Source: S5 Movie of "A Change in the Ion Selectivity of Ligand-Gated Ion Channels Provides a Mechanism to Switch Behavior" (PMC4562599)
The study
Tyramine is released by one pair of neurons, the RIMs. LGC-55, a tyramine-gated chloride channel, is present in neck muscles and several head neurons. The authors compare animals carrying the native channel with animals carrying a version with altered ion selectivity, and examine behaviour.

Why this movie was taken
It is the native-channel animal in the optogenetic test. The light-activated cation channel ChR2 is expressed from the tdc-1 promoter to activate the RIMs with blue light. The caption says wild type; the methods say these assays used an unc-3 mutant background, which limits locomotion and keeps the animal in view. Young adults were fed all-trans retinal. The paper describes filming the head for 10 s before and after a 2-s blue light pulse. Single greyscale transmitted-light view; no fluorescent marker is shown. Frame rate, scale and pulse timing in this file are not stated. A short pale line at upper right in the last frame is unexplained.

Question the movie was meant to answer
Do head movement and neck length change with blue light, and if so, how and when?

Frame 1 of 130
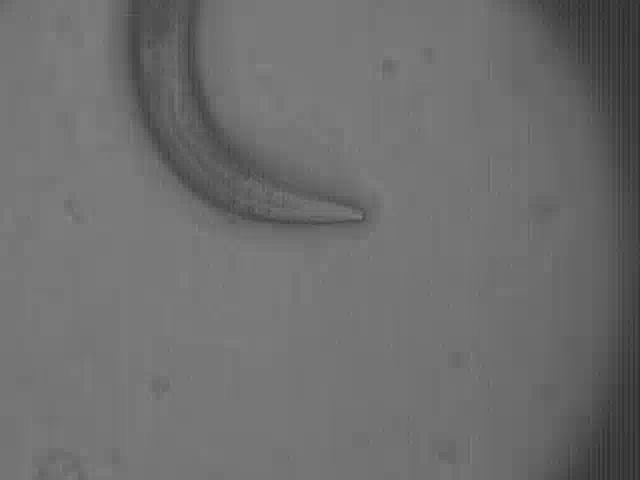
This is the front end of a young adult *C. elegans*, a muscular tube held under internal pressure, in which neck length and bending both depend on muscle tone. Head and neck muscles on opposite sides normally contract in alternation, driven by head motor neurons, and swing the nose back and forth during foraging. The *unc-3* background impairs ventral cord motor neurons, so the body travels poorly while the head can still move. In earlier work, touch-evoked escape activates the RIMs, and their tyramine opens LGC-55 on neck muscles and head neurons to suppress these swings. Chloride entering through the native channel should hyperpolarize the muscle, so ChR2 activation of the RIMs is predicted to still the head and let the neck relax and lengthen.

In this frame, the neck and anterior body hold a smooth, deep bend, while the tapered head is nearly straight out to the nose. The bend implies shorter muscle on the concave side than on the convex side, probably from unequal contraction, although one frame cannot separate active tone from a passively held posture. Nothing here shows whether the RIMs are active or the light is on. This posture is therefore a starting reference for later movement and length.

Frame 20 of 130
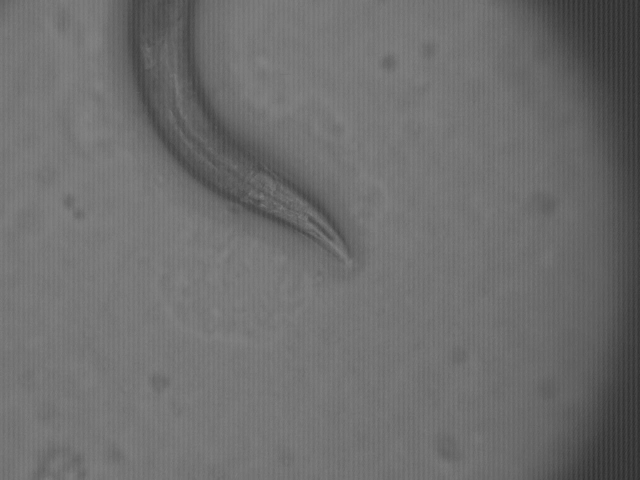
The head motor system is actively bending the head, so neck and head muscle is not silenced at this point. The nose flexes first, toward the formerly convex side. The neck then swings the same way, and the deep anterior bend becomes a shallow S while the body behind barely moves. The sharp nose curl then partly opens and returns slightly, with the neck still swung over.

Muscle on the newly concave side probably contracts while the opposing muscle relaxes. The nose leading the neck suggests that head segments are driven partly independently, as in normal foraging. The nearly stationary body fits the *unc-3* background, in which body movement is scarce but head movement is normal in other work (PMC3614513).

This movement fits a period before strong tyramine release, and the field shows no brightening that would mark a light pulse. The opening stillness is a single picture held for eight frames, so it is not evidence of a pause. Spacing between internal marks along the neck rises by only about 2%, too little to call lengthening while posture and nose focus are changing.

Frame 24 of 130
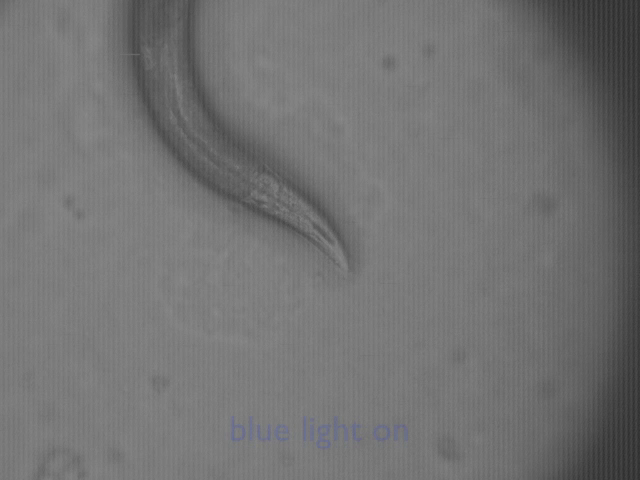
The blue light has now reached the animal: the whole field brightens in the same picture in which the label first appears. ChR2 should therefore be starting to depolarize the RIMs, and the earlier foraging-like swing belongs to the unstimulated baseline. Between these two consecutive pictures, the head bends a little more toward the same side: the nose tip curls slightly inward and the head's outer curve bows out, while the body behind barely moves.

Muscle on the concave side probably still carries some contraction from the preceding bend. ChR2 opens within milliseconds and LGC-55 is itself an ion channel, so the neck could respond quickly. However, tyramine must first be released and reach the muscle, and the light came on somewhere within this single picture interval. This small flexion most likely continues the baseline swing, but it cannot be assigned firmly.

The neck shows no clear lengthening, and the remaining head curvature gives no sign yet of full relaxation. Arrest of movement needs later frames to judge.

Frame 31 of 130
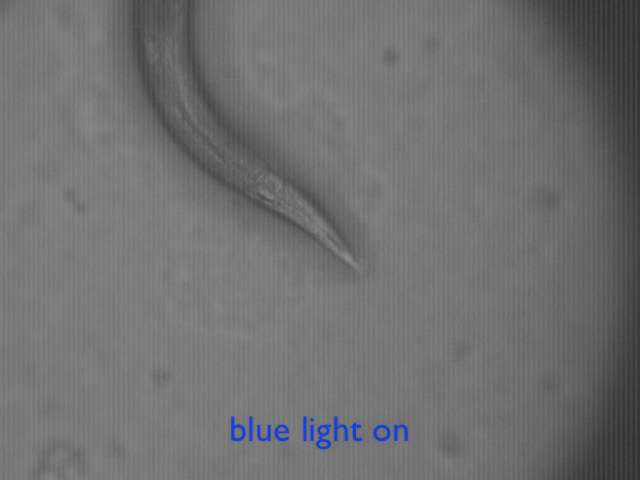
The head is unbending and the neck is lengthening within the first pictures of blue light, the first change here in the direction predicted for tyramine acting through LGC-55. The nose edges forward while the head stays curved, then the curve opens quickly into a much straighter taper. The probable terminal bulb and the neck behind it also advance, even after allowing for a brief jolt of the whole field in the last picture.

Internal marks along the neck behind the bulb move apart by about 3-4%, more than the small trend before the light, and the head outline narrows. A pressurized tube that becomes longer and thinner is what falling muscle tone would produce, so RIM-released tyramine is probably opening LGC-55 and letting chloride reduce the contraction on the concave side.

Active contraction on the opposite side, as in an ordinary foraging swing, could also straighten the head but would not by itself lengthen the neck. The jolt also changed focus, so the narrowing is less certain than the spacing of the marks, and the head has not yet stopped moving.

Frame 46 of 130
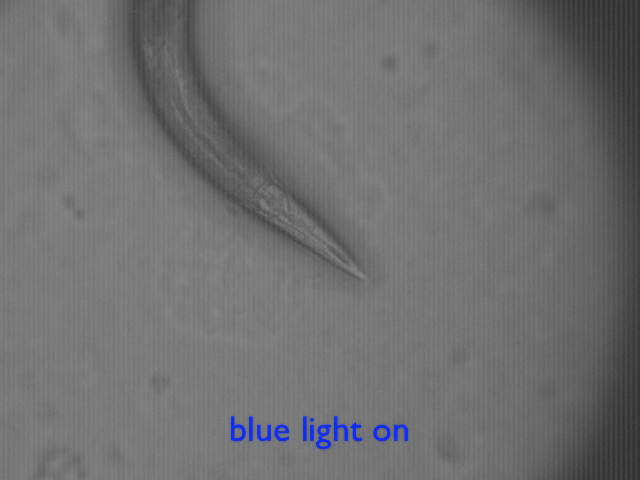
The head has now nearly stopped swinging under blue light while the neck finishes lengthening, the pattern expected if tyramine suppresses foraging and relaxes neck muscle. The remaining head curve opens early in the interval, and the nose ends slightly farther forward after allowing for the field jolt. The head then stays almost motionless, in line with the front of the neck, with no return bend.

Internal marks behind the probable terminal bulb spread by another 2-3% and then level off, so the neck is about 5% longer than when the light came on. The bulb-to-nose part gains less and depends more on focus. If RIM-released tyramine is holding LGC-55 open, chloride entry would keep neck muscle hyperpolarized, while LGC-55 on head neurons would probably help quiet the drive for the next swing.

The bend behind the neck persists, fitting an effect restricted to the head and neck, although this region hardly moved before the light either. Unbending accompanies the lengthening and could inflate it slightly. The stillness is short so far and must last to be convincing.

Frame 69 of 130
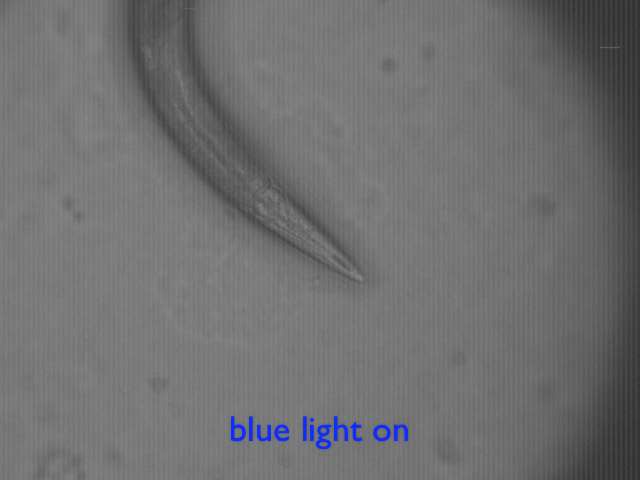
The head stays arrested for the whole interval, which strengthens the case that tyramine is suppressing foraging: the stillness already lasts longer than the swing before the light. The nose and neck hold the same nearly straight line with no swing to either side, and most of their slight displacement matches a drift of the whole field.

Continued RIM activation probably keeps tyramine present and LGC-55 open, so chloride conductance holds neck muscle near rest and quiets the head neurons that would start the next bend. The neck neither shortens nor visibly lengthens further: the spacing of internal marks behind the probable terminal bulb, and from there to the nose, stays within about 1%. Relaxation had therefore probably reached a plateau by the previous frame. Absence of shortening argues against strong contraction on both sides, which could also immobilize the head.

A long spontaneous pause or a direct response to blue light remains possible; resumed swinging after light-off would help link the arrest to the stimulus.

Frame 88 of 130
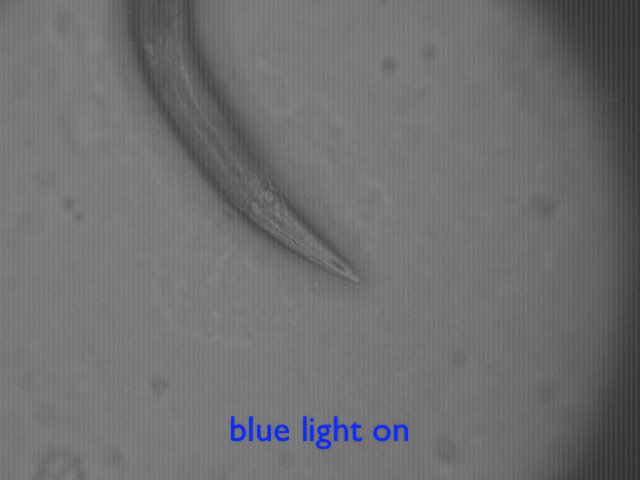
The front of the animal begins to slide backward while foraging swings stay arrested and the blue light is still on. The body behind the neck moves first and farthest: its internal marks shift tailward and its deep bend opens, while the probable terminal bulb and nose draw back less. The back of the head turns with the body, so a gentle curve forms in the neck on the same side as the body bend, although the nose itself hardly changes direction.

This pattern looks like the head being pulled and turned from behind, not like a new head flexion. The spacing of internal marks along the neck and from the bulb to the nose stays within about 1%, so the relaxed length is kept and the small withdrawal is not neck shortening.

Backward movement is a plausible second effect of the same stimulus: in other work, depolarizing the RIMs triggers reversals, and tyramine prolongs them by inhibiting the forward-promoting AVB neurons through LGC-55 (PMC8570696). Passive slipping or relaxation of the body wall could look the same. No opposite bend follows, so the drive for foraging still appears suppressed.

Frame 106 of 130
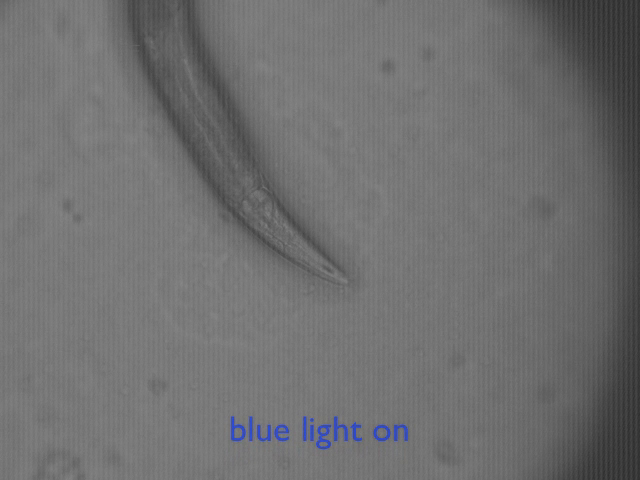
The head remains free of side-to-side swings to near the end of stimulation, while the whole visible front of the animal slides steadily backward. The nose, the probable terminal bulb and marks in the body behind it all retreat together by nearly a tenth of the bulb-to-nose distance, far more than the field drift. The curve in the neck, on the body's concave side, deepens slightly as the bend farther back opens.

Spacing from the bulb to the nose, and along the neck behind the bulb, changes by less than 1%. The withdrawal is therefore backward displacement of the body and not neck shortening, and neck muscle shows no sign of contracting strongly again. The field is still brightened by the stimulus although its label is starting to fade, so the retreat happens under the light.

The combination of quiet head and backward movement resembles the touch-evoked escape, in which RIM tyramine suppresses head movement while the animal backs up. The *unc-3* background would be expected to make any reversal slow and weak. Most of the body lies out of view, so passive slipping cannot be excluded.

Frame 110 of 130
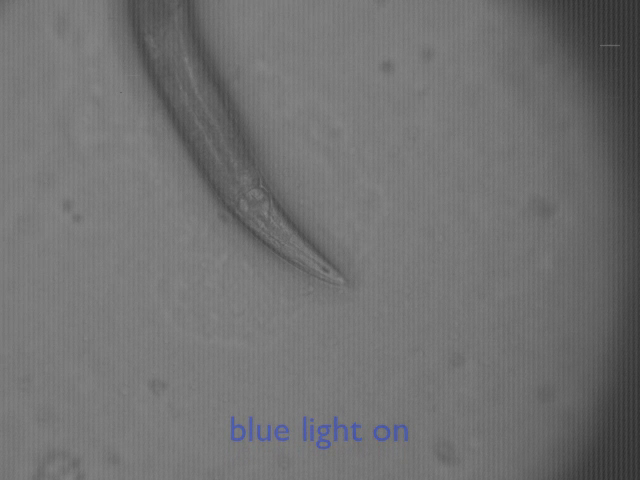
The backward slide continues, with the foraging drive still quiet, as the light label fades. The nose, the probable terminal bulb and the marks in the body all retreat by another small step in this single picture interval, against debris that stays put, and the nose and neck keep their gentle curve with no swing to either side. Spacing from the bulb to the nose and along the neck is unchanged, so the neck keeps its length while the animal moves back.

The field is still brightened, so the blue light is still on even though its label is fading. ChR2 is therefore probably still holding the RIMs depolarized, and the continued stillness is part of the response to light, not a lag after it. Sustained tyramine release would keep LGC-55 open on neck muscle and head neurons.

The interval is too short to tell a steady slide from one that is speeding up, and it says nothing yet about recovery.

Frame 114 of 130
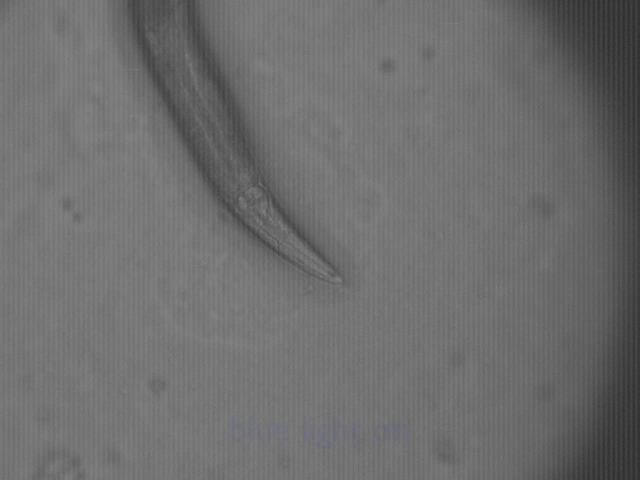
The blue light goes off in this interval, when the whole field drops back to its brightness before stimulation, and the foraging swings have not resumed. The head keeps its gentle curve, and no rapid flexion or opposite bend follows. The backward slide goes on: nose, probable terminal bulb and body marks retreat together against debris that stays put, with no change in bulb-to-nose spacing. Neck shortening is therefore not what draws the nose back.

The dark structure just behind the nose tip fades, probably from a slight tilt or roll of the nose, and should not be read as muscle contraction.

ChR2 closes within tens of milliseconds in the dark, but tyramine already released must be cleared and LGC-55 must close before head neurons and neck muscle recover. Because this is the first picture after light-off, continued stillness here is expected and cannot yet show a lingering effect. It also cannot distinguish tyramine action from a spontaneous pause.

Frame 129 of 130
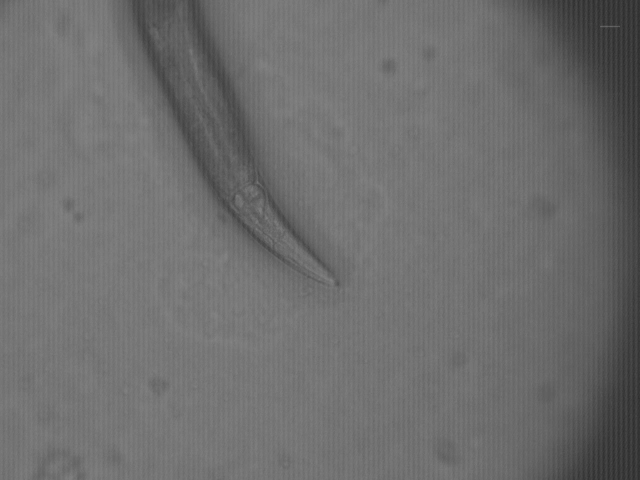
The head remains quiet in the few pictures after light-off, so the movie ends without visible recovery of foraging. The nose and the landmarks at the back of the head, probably around the terminal bulb of the pharynx, keep slipping slightly backward and toward the convex side, and the body marks behind them do too. Their spacing does not shrink and no swing follows, so the whole front of the animal is moving and head or neck muscle is not visibly contracting. The sharper internal detail probably reflects focus or roll.

Residual tyramine, LGC-55 closing slowly or delayed restart of head neurons could explain the continued quiet, but so could a spontaneous pause, and the tail is much shorter than the light pulse.

Across the movie, a foraging swing gives way to arrest after the light comes on. The neck lengthens by about 5% as this happens and stays extended, and a backward slide then starts while the light is still on. All three fit RIM release of tyramine acting through chloride-passing LGC-55. Without recovery or a matched control, this movie alone cannot tie them to tyramine or LGC-55.

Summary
The RIM neurons release tyramine, and LGC-55 in neck muscle and head neurons passes chloride in response. This should hyperpolarize those cells, quieting the drive for foraging swings and letting the pressurized neck relax. Times are frame numbers, because frame rate is not stated; each camera picture is held for several frames.

Between frames 8 and 20 the head made one foraging swing: the nose flexed, then the neck followed toward the formerly convex side. The whole field brightened at frame 24, with the first trace of the label, and dropped back between 110 and 114, so these mark the light pulse. Under the light the head opened out of its curve, the neck lengthened, and swinging had nearly stopped by frame 46.

From shortly after frame 69 the visible front of the animal slid backward, the body first and the head after it, with no swings. By frame 129 the nose had retreated by about a fifth of the distance from the probable terminal bulb to the nose. The body bend opened and a gentle curve formed in the neck. Foraging had not restarted.

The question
Head movement changes: a swing before the light gives way to arrest within the first quarter of the pulse, lasting to the end. If the pulse is the 2 s described, played at even speed, arrest took about half a second. The baseline (about half a second) and the tail (less) are too short to measure swing rate or recovery.

Neck length also changes. Internal marks behind the terminal bulb moved apart by about 5% between frames 24 and 46, against about 2-3% drift in the same direction before the light. They then held, losing at most about 3% by frame 129. Bulb-to-nose spacing rose slightly and never shrank, so the later withdrawal is not neck shortening. Unbending and roll could account for part of the lengthening.

The companion movie (S6) of the cation-channel animal shows the opposite under the same light: its head becomes shorter and blunter and keeps swinging through large bends. Blue light alone therefore need not arrest the head, and channel selectivity probably sets the sign of the response. These are single animals, and this movie alone cannot assign the arrest to tyramine or LGC-55.

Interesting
1. Backward movement begins under the light while the head is arrested and the neck stays long (from just after frame 69). RIM depolarization triggers reversals in other work, and tyramine prolongs them by inhibiting AVB through LGC-55 (PMC8570696), so this may be a weak reversal in an *unc-3* animal. Passive slipping is the alternative. I am confident of the displacement and unsure of its cause. Filming the whole body, with LGC-55 restored only in AVB or only in neck muscle, would separate these.

2. Lengthening is nearly complete when the head stops, well before the slide begins (frames 46 and 69). Muscle relaxation may be the fast effect and reversal drive the slower one. Confidence is moderate. Calcium imaging in neck muscle and AVB during the pulse would test the order.

3. The same stretch of body loses some of its bend while a curve appears in the neck (frames 69 to 129). A bend travelling toward the head would fit backward locomotion; passive rearrangement during slipping would also fit. Confidence is low. Longer recordings with logged pulses, no-retinal controls, and *tdc-1* and *lgc-55* mutants would help.

